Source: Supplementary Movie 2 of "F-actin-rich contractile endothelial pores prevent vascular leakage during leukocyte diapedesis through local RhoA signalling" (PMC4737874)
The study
The authors examine how cultured human umbilical vein endothelial cells (HUVECs) behave while leukocytes cross the endothelial layer, using FRET biosensors for the small GTPase RhoA.

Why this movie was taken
It is a control recording. The HUVECs were treated overnight with TNF-alpha, and human neutrophils were perfused over them at 0.8 dyne per cm2. The endothelial biosensor is DORA RhoA mutant PKN, in which a point mutation (L59Q) in the PKN domain prevents it binding active RhoA. It was made to report image misalignment, motion artefacts or pH effects. Left column, top to bottom: Venus/Cer3 ratio (labelled YFP/CFP), merge of ratio and DIC, and DIC. Right column: zooms of the boxed region. The colour bar runs from 0.40 (dark/blue, low ratio) to 1.40 (red/white, high ratio). Wide-field microscopy, 40x oil objective, both emissions recorded simultaneously, one frame every 5 s for about 9 min; clock in min:s. No scale bar is visible.

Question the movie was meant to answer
Does the mutant biosensor's ratio change in the endothelial cell while neutrophils interact with and cross the layer, and if so, where and when?

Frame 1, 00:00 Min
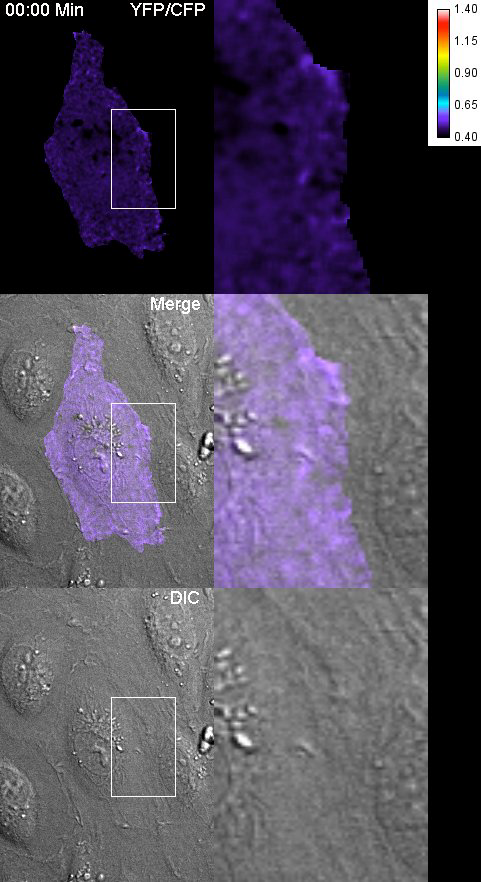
This is an inflamed endothelium: HUVECs form a confluent sheet, and overnight TNF-alpha normally makes such cells display E-selectin, ICAM-1 and VCAM-1, which let neutrophils roll, arrest and crawl to a crossing site under flow. As a neutrophil squeezes through, the endothelium must open and reseal without leaking. In other work, RhoA supports this by driving actomyosin contraction through effectors such as ROCK. In the working DORA sensor, active RhoA binds the PKN domain and brings the fluorophores together, raising the Venus/Cer3 ratio. Here L59Q blocks that binding, so the cell can activate its own RhoA without the sensor reporting it. Any ratio change would point to motion, misalignment or pH.

At the start, one spread HUVEC expresses the sensor among unlabelled neighbours, its flat margins meeting theirs with no obvious gap. Refractile granules or vesicles cluster around its nucleus. Its ratio is low and nearly even, close to the bottom of the scale, as expected of a sensor that cannot close. Slightly higher patches along the margin probably reflect the weak signal of thin cytoplasm, not local RhoA activity. No neutrophil is recognisable on this cell or at the boxed border; the small, highly refractile body over a neighbour is unidentified. This is therefore a baseline before contact.

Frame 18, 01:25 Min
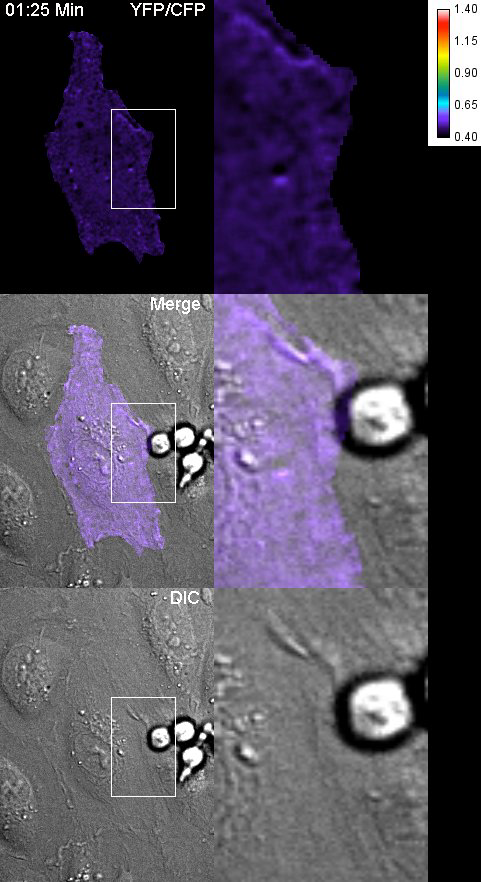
Neutrophils have now reached the endothelium, and the early adhesion steps are under way. A rounded cell beside the refractile body at 00:45 is over the sensor-expressing HUVEC at 00:50, barely moves by 00:55, and lies at the opposite margin by 01:00. With only one such cell present at a time, this is probably one neutrophil that tethers, is carried on by the flow and is caught again; it is gone by 01:20. Others then accumulate upstream over the neighbour, and one arrests at the boxed border at 01:20 and is still there at 01:25. They remain round and bright in DIC, so they are on the apical surface. Selectin-mediated capture and integrin arrest on ICAM-1 probably explain this; cells already held may help catch others.

The HUVEC forms shifting ridges along the boxed margin, probably Rac-driven membrane ruffles. They were present by 00:15, before any neutrophil was seen on this cell, so contact need not have caused them.

The mutant sensor's ratio stays low. Brief margin rises occur at 00:55 and 01:05, but equal ones at 00:35 and 00:45 precede any contact with this cell, and then the opposite margin dips, which favours a small image displacement. RhoA activity itself remains unreported.

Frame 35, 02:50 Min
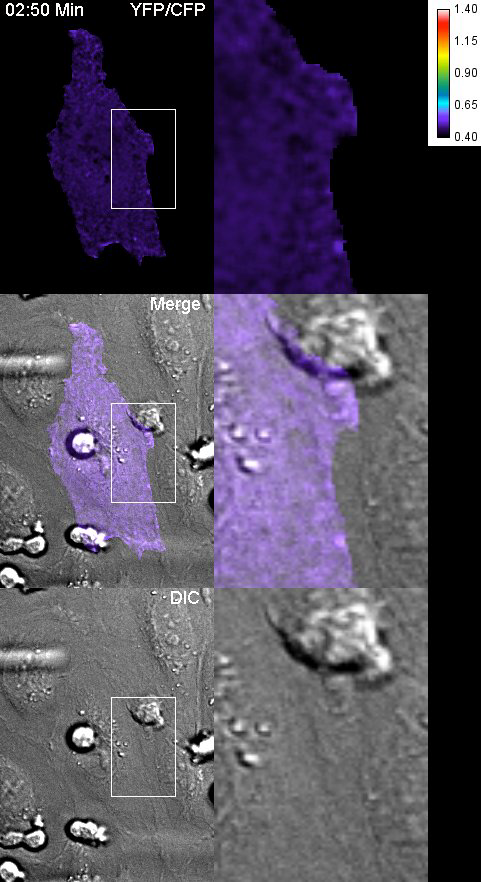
The boxed-border neutrophil switches from arrest to spreading and crawling, and does so abruptly. It is still round and bright at 01:55; by 02:00 it has flattened from one side into a low, textured cell with a thicker rear, and by 02:50 it has moved further up the junction. Actin-driven polarisation under integrin and chemokine signalling probably powers this. It could be flattening on the apical surface or starting to slip beneath the neighbour; no pore or clear endothelial edge over it proves crossing.

The HUVEC remodels its margin beside it, leaving a small lobe where the neutrophil had rested. This may be a ruffle helping to keep the junction closed, though the margin was already ruffling before contact.

Another neutrophil, probably from the cluster, moves downstream over the HUVEC from 01:35, covering up to about a cell diameter or more in 5 s. That is too fast for crawling, so it is probably being dragged or rolling on its adhesions. It pauses from 01:55 to 02:30, then goes on to the lower margin. A new one is caught near the opposite margin by 02:25 and shifts upstream toward the nucleus. Streaks show others passing unarrested.

The mutant sensor stays low. Its 02:10 rise runs along the margin, well beyond the contact, while the opposite margin falls; it is over by 02:15, suggesting an edge artefact.

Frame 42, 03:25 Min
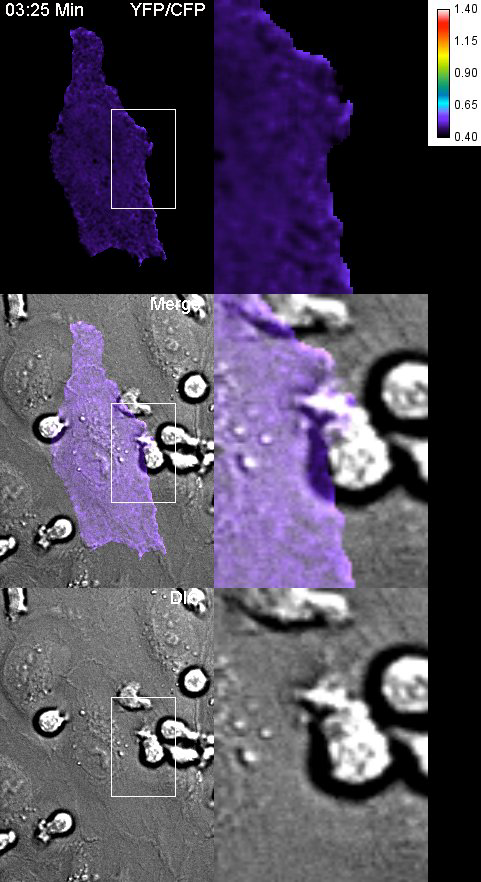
A second neutrophil goes from arrest to polarised at the boxed junction within about 25 s. One round cell lands against the first neutrophil at 02:55, and another settles on the HUVEC margin by 03:00. By 03:10 that one pushes out a ragged protrusion toward the lobe, and by 03:25 its body has lengthened into it. Probably integrin and chemokine signals drive Rac-dependent actin assembly at this front. It remains thick and bright, so it is still apical; the front may be probing the junction, but no crossing is visible.

The first neutrophil continues up the margin and becomes elongated and brighter, which weakens the earlier suggestion that it was slipping underneath. The neutrophil near the nucleus moves to the opposite margin with a small process behind it, perhaps a uropod; crawling or flow drag could carry it.

The HUVEC lobe becomes smaller and ragged, consistent with continued ruffling. The mutant sensor shows no sustained rise beneath these contacts, only weak margin flicker, so adhesion and shape change do not by themselves generate a false signal.

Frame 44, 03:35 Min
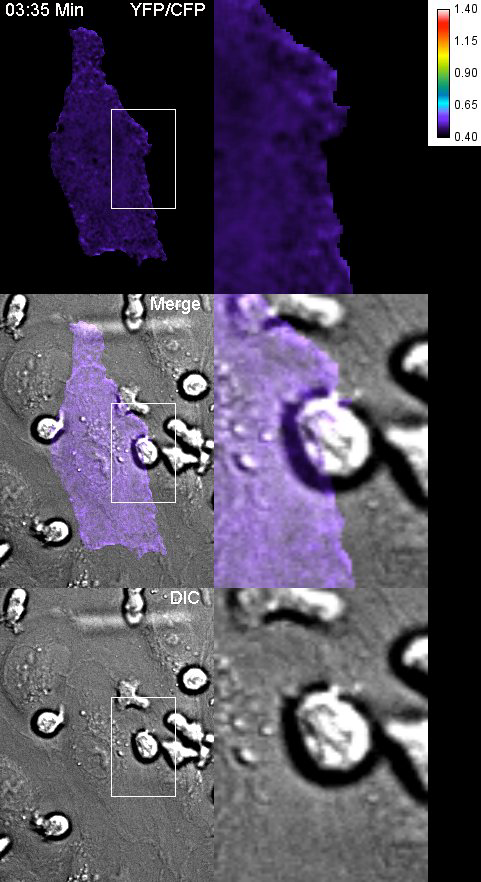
The neutrophil at the boxed junction abandons its first front instead of committing to cross. Its ragged protrusion becomes shorter and blunter by 03:30, and by 03:35 the cell is a compact oval with only a small knob left, its body now further over the HUVEC. The earlier "arrest to polarised" change was therefore a reversible probing step. Probably the Rac-driven actin front collapsed and cortical myosin tension rounded the cell up, although weakened adhesion or flow drag could also contribute. It stays thick and bright, hence apical, with no sign of a pore.

Neighbouring neutrophils in the cluster become more angular and spread, while the first neutrophil, further up the margin, stays irregular and keeps changing its outline. Streaks show other cells still passing in the flow.

The HUVEC keeps its small lobe beside the contact. The mutant sensor stays low beneath the neutrophil even as that cell retracts and shifts onto it, and the margin flicker fades, so this movement creates no false local signal.

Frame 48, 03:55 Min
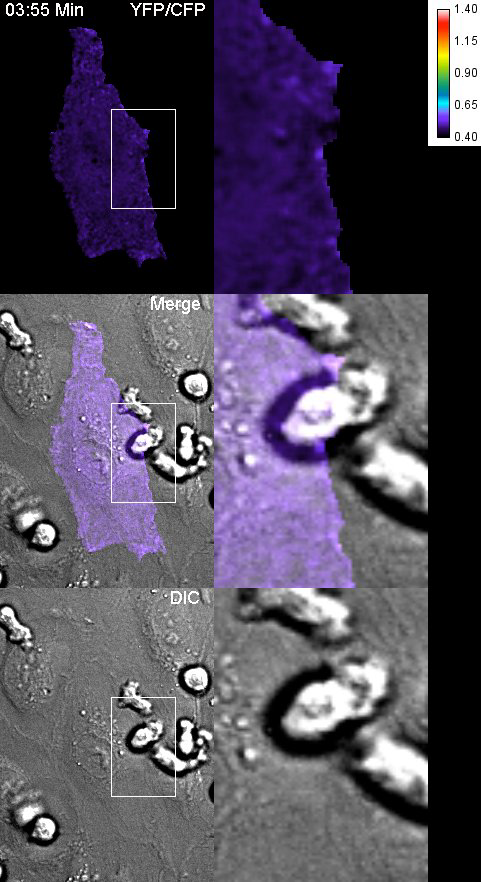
The neutrophil at the boxed junction recovers from its failed probe by polarising in a new direction, toward the neighbouring endothelial cell. It rounds up fully by 03:40, then a small, bright process appears beside it at 03:45, enlarges by 03:50 and becomes a broad lobe by 03:55, as the cell body narrows behind it. Probably a new Rac-driven actin front formed here, steered by integrins or chemokine; the cluster neutrophil touching it at 03:40 may have contributed before separating. The body stays thick and bright, so crossing is still not shown, although the front now overlies the neighbour beyond the junction.

Adhesion elsewhere remains reversible. The neutrophil at the opposite margin is gone by 03:45, favouring flow drag for its earlier displacement and making its trailing process perhaps a membrane tether. Another stops briefly near the lower margin at 03:50, then leaves.

The HUVEC's lobe shrinks slightly, while the mutant sensor stays low under the repolarising neutrophil; small bright spots at its margin come and go as before.

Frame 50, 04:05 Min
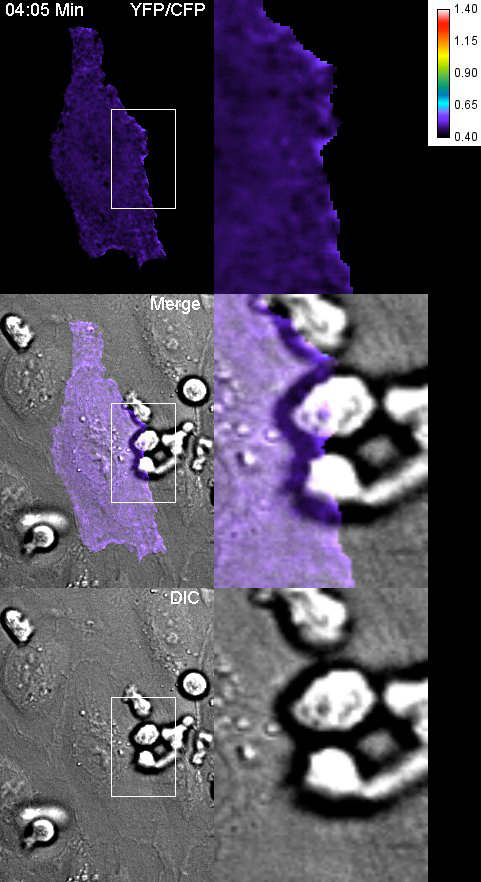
The junction neutrophil pulls its body into its new front and then rounds up again, so the turn toward the neighbour produces only a small shift, not a crossing. By 04:00 the lobe has merged into a broad forward end with a tapered rear still over the HUVEC; by 04:05 the cell is a compact oval straddling the margin. Probably myosin contraction drew in the rear before the front collapsed. It stays thick and bright, hence apical.

Meanwhile a cluster neutrophil reaches the HUVEC. Its near end advances to the margin by 04:00, and by 04:05 forms a thick, rounded head there, joined to the cluster by a narrow, straight stalk. This could be one strongly stretched cell with a trailing uropod, or two cells still attached.

The HUVEC's lobe becomes blunter, probably continued ruffling. The mutant sensor remains low beneath both contacts; fine margin spots at 04:00 do not grow into a sustained rise, so even crowding and rapid shape change here create no substantial false signal.

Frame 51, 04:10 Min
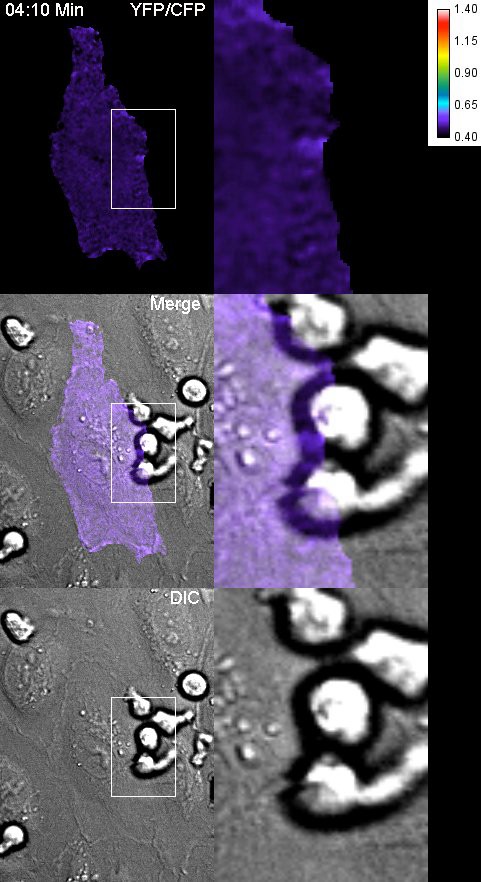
The neutrophil cluster loosens as its members polarise separately toward the HUVEC margin. The cell with the long stalk advances: its smooth, thick head becomes broader, more textured and less bright where it overlies the HUVEC, so its front is probably flattening as actin spreads it over integrin contacts. The stalk curves behind it as a continuous tail and now looks separate from the cluster cell above, favouring one stretched neutrophil with a trailing uropod rather than two joined cells.

That upper cluster cell now points a tapered front toward the margin, between the first neutrophil and the junction neutrophil. The junction neutrophil becomes rounder and shifts slightly toward the neighbour, with only a blunt bulge along the junction, so it has not repolarised strongly. All remain bulky; no crossing is visible.

The mutant sensor stays low. A faint spot appears at the margin between two contacts, but it is within the earlier flicker and would need to persist to matter.

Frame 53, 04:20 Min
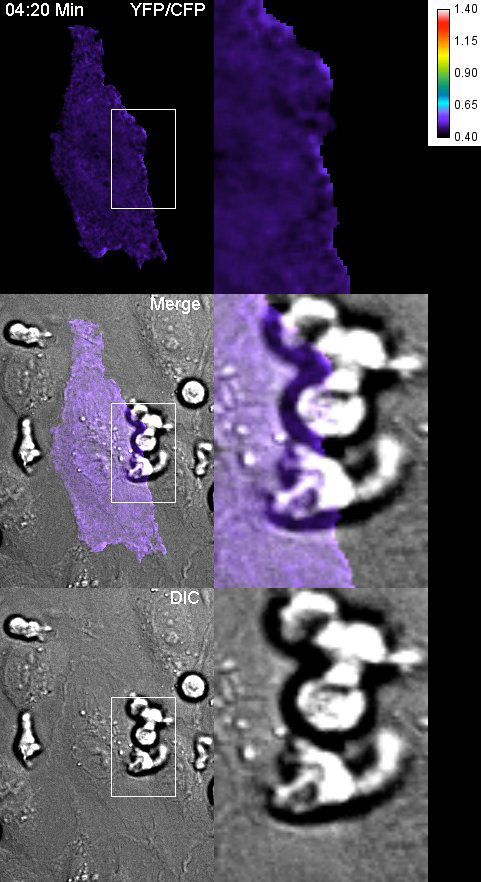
The long-tailed neutrophil frees its rear and spreads actively onto the HUVEC. By 04:15 its tail is shorter and ends freely, confirming one cell with a trailing uropod, while a thin process reaches out from its head. By 04:20 the head is a branched, uneven front with a thinner centre, and the tail curls up behind. Probably myosin helped pull the rear free while Rac-driven actin extended several competing protrusions. The cell still lies over the HUVEC, with no pore visible.

The upper cluster cell is gone by 04:15, so its tapered end may have been stretching before detachment rather than active polarisation. An elongated neutrophil at the HUVEC's opposite margin, beyond it by 04:20, could be that cell carried by flow. By 04:20 another, probably a newly captured cell, bridges the first and junction neutrophils.

The mutant sensor's 04:10 spot does not persist. The thin margin rise at 04:20 extends beyond the contacts, favouring an edge artefact.

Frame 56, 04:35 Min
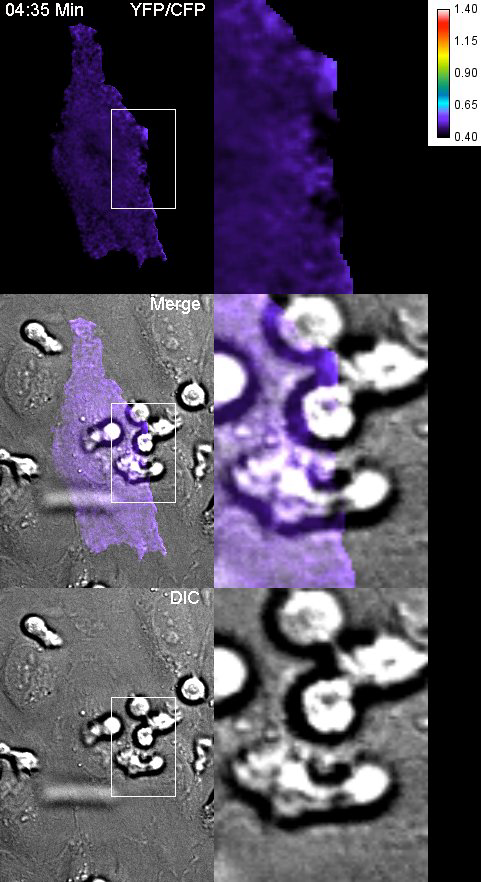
The long-tailed neutrophil spreads its leading half over the HUVEC while keeping a thick rear over the neighbour. By 04:25 its branches fill in to form a broad, textured front; by 04:30 this is a patchy, thinner sheet with a fine process reaching ahead, and the trailing uropod has shortened into a bright bulb. Actin-driven spreading probably powers this, with myosin gathering the rear. Thinness alone does not show crossing: most of the cell stays bright and thick-edged, and no pore is clear. A faint grainy patch also appears between this cell and the junction neutrophil, and could belong to either.

The first and junction neutrophils round up as the bridging cell pulls away into a spindle over the neighbour. Another neutrophil, perhaps the one seen beyond the cluster at 04:30, is on the HUVEC by 04:35, with irregular material attached.

The mutant sensor rises in a small corner of the margin between the two rounded neutrophils, to a ratio of nearly 0.6 against 0.43 in the cell body, over a larger area at 04:35 than at 04:30, while dark notches form nearer the spreading cell. At 04:35 the HUVEC's opposite margin dips. Because binding is blocked, edge motion, misalignment or pH are likelier than RhoA activity.

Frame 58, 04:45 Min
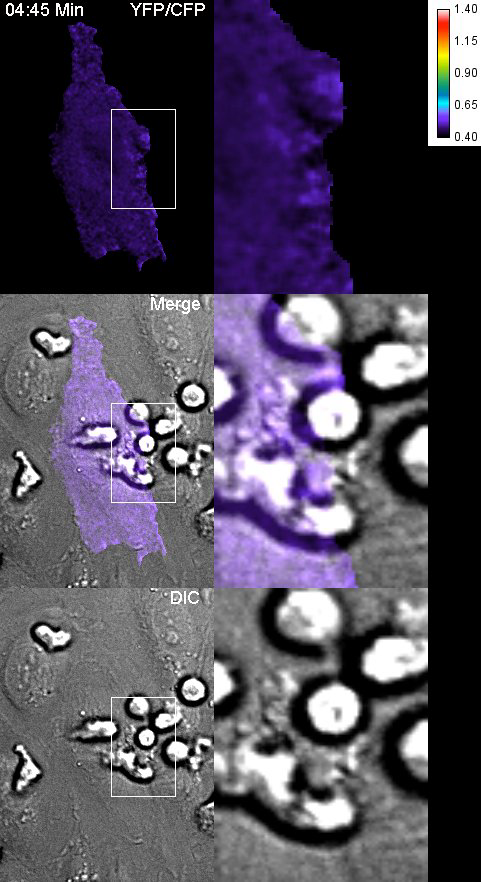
The long-tailed neutrophil gathers itself over the HUVEC while a second, flatter structure emerges beside it at the junction. Its thick bulb over the neighbour shortens by 04:40 and reaches the junction by 04:45, so myosin is probably retracting the rear. Between it and the junction neutrophil, a thin, grainy, low-contrast area becomes clearer and borders the junction neutrophil's side. It could be a thin part of the long-tailed cell, or a front that the junction neutrophil has pushed beneath the endothelium under its round body. The junction neutrophil's round shape does not exclude this second reading, because an apical body can stay round while a front spreads below it. No pore is visible, so ownership and crossing remain open.

The bridging cell separates and compacts. Another neutrophil settles over the neighbour at 04:40 and stays, so recruitment continues; the one on the HUVEC lengthens.

The HUVEC margin bulges slightly between the rounded neutrophils, probably a ruffle, and is indented beside the junction neutrophil. The mutant sensor's 04:35 rise on the bulge weakens and becomes patchy as the edge changes, supporting an edge or motion artefact. The ratio beneath the spreading neutrophil stays low, with small light and dark patches.

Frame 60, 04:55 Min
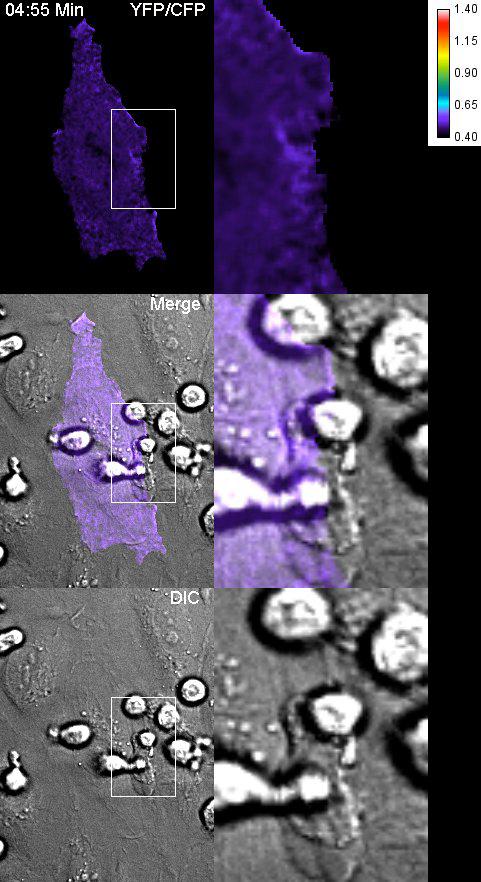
The junction neutrophil has probably begun diapedesis. By 04:50 a grainy sheet with a sharp outer ridge surrounds one side of its base, and a faint, smooth crescent shows beyond the long-tailed cell's head, like a very thin front already spread ahead. By 04:55 a grainy lobe fills part of this path past the margin, and a short bright process joins the cell toward it. Over the same 10 s its bright apical profile shrinks by about a quarter and becomes angular. A shrinking thick body beside a growing flat area suggests actin extending a front beneath the endothelium while myosin squeezes the rest through, though no pore is visible.

The long-tailed neutrophil also narrows at the margin, its round head joined to a thick body over the HUVEC by a waist at 04:55. It overlies the flat lobe, so its part is hard to exclude, but it stays bright and is drawing back over the HUVEC. The cluster spindle rounds into a broad, granular cell.

The mutant sensor's margin bulge signal is gone by 04:50; a faint patch beside the junction neutrophil at 04:55 remains within earlier flicker. Probable entry beneath the endothelium therefore produces no substantial false ratio rise so far.

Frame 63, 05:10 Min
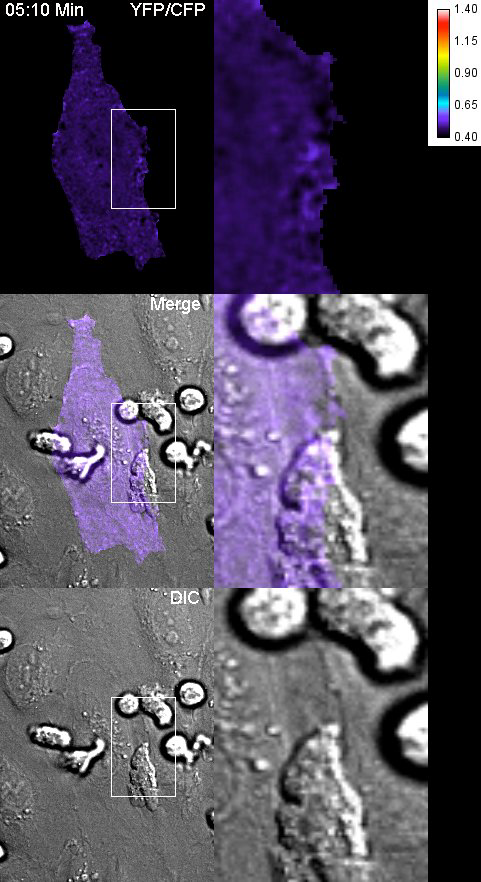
The junction neutrophil completes its probable diapedesis, about 25 s after its apical body first began to shrink. By 05:00 its round body opens into the grainy flat lobe, leaving a bright cap; by 05:05 the whole cell is thin and textured, and by 05:10 only a small bright tip, probably the uropod, and a bright edge remain as it moves down the junction. Losing its thick apical profile while keeping a crisp outline strongly suggests it now lies beneath the endothelium, its contents probably squeezed through by myosin behind an actin-driven front.

The long-tailed neutrophil does not cross. It stays thick, pulls its thin end off the contact by 05:10 and retreats over the HUVEC.

The HUVEC's labelled area continues over part of the flat cell, with no wide gap, but its edge here now lies about a quarter of a neutrophil diameter further in than before, as if pushed aside or drawn back. The mutant sensor rises by only a few per cent around the site at 05:05 and is back by 05:10 to 05:15, as a patchy strip with dark neighbouring spots, more consistent with displacement or misalignment than RhoA activity.

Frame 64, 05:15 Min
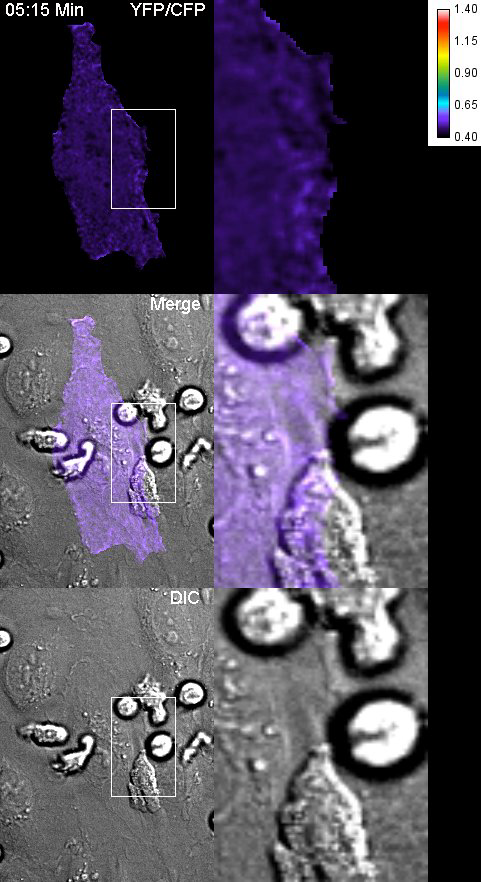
The crossed neutrophil has begun moving along the junction in what is probably the subendothelial space. It stays thin and grainy, the notch in its side fills in, and its bright rear cap shrinks to a narrow tip as the whole cell shifts further down the margin. Probably actin advances the front while myosin retracts the last of the uropod. The HUVEC's label covers only part of this cell, and the rest extends past the labelled margin, presumably under the unlabelled neighbour.

The round neutrophil over the neighbour parts from its ragged attachment, which remains behind as an elongated, angular body, suggesting two cells. It moves to the HUVEC margin just behind the crossed cell's tail; whether it will use the same site is unknown. The cluster neutrophil turns a blunt lobe along the margin.

The HUVEC's margin looks smoother, with no visible gap. The mutant sensor's weak 05:10 patch fades into faint mottling, so the completed probable crossing still causes no sustained false rise.

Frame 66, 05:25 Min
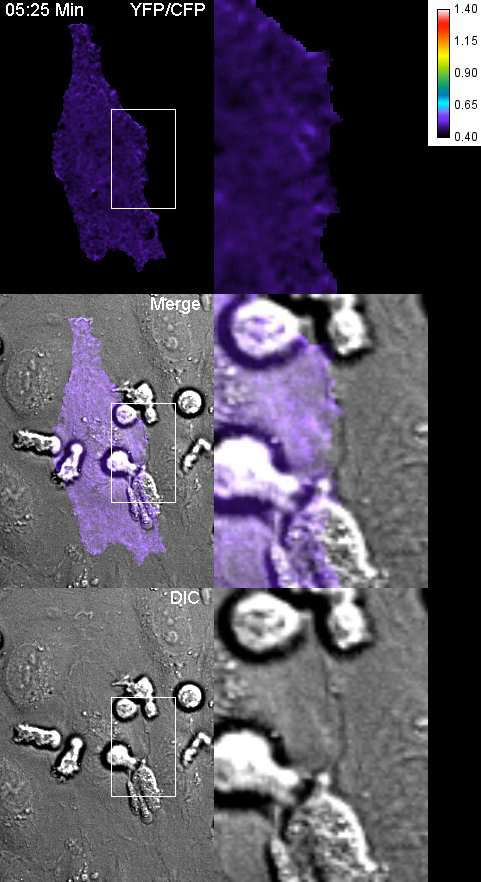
The crossed neutrophil keeps migrating beneath the junction, and its front becomes more divided. By 05:25 it splays into finger-like lobes pointing further down the margin, while the small bright tail tip barely moves. Probably several actin-driven protrusions compete in the narrow subendothelial space while the uropod is still held near the crossing site.

The round neutrophil that had reached the margin does not follow it through. By 05:20 its body lies over the HUVEC, drawn out into a taper anchored near the crossed cell's tail; by 05:25 the taper is shorter and blunter. So large a shift in 5 s suggests flow drag against a remaining adhesion, rather than crawling. It stays thick and apical.

Its departure exposes the junction as a fine, continuous line above the tail, with no gap, consistent with the endothelium staying closed there.

The mutant sensor rises in a thin strip along the HUVEC's margin over the crossed cell at 05:20, beside a dark slit, and falls by 05:25, leaving a small hole in the signal. Displacement or thinning of this edge is the likeliest cause.

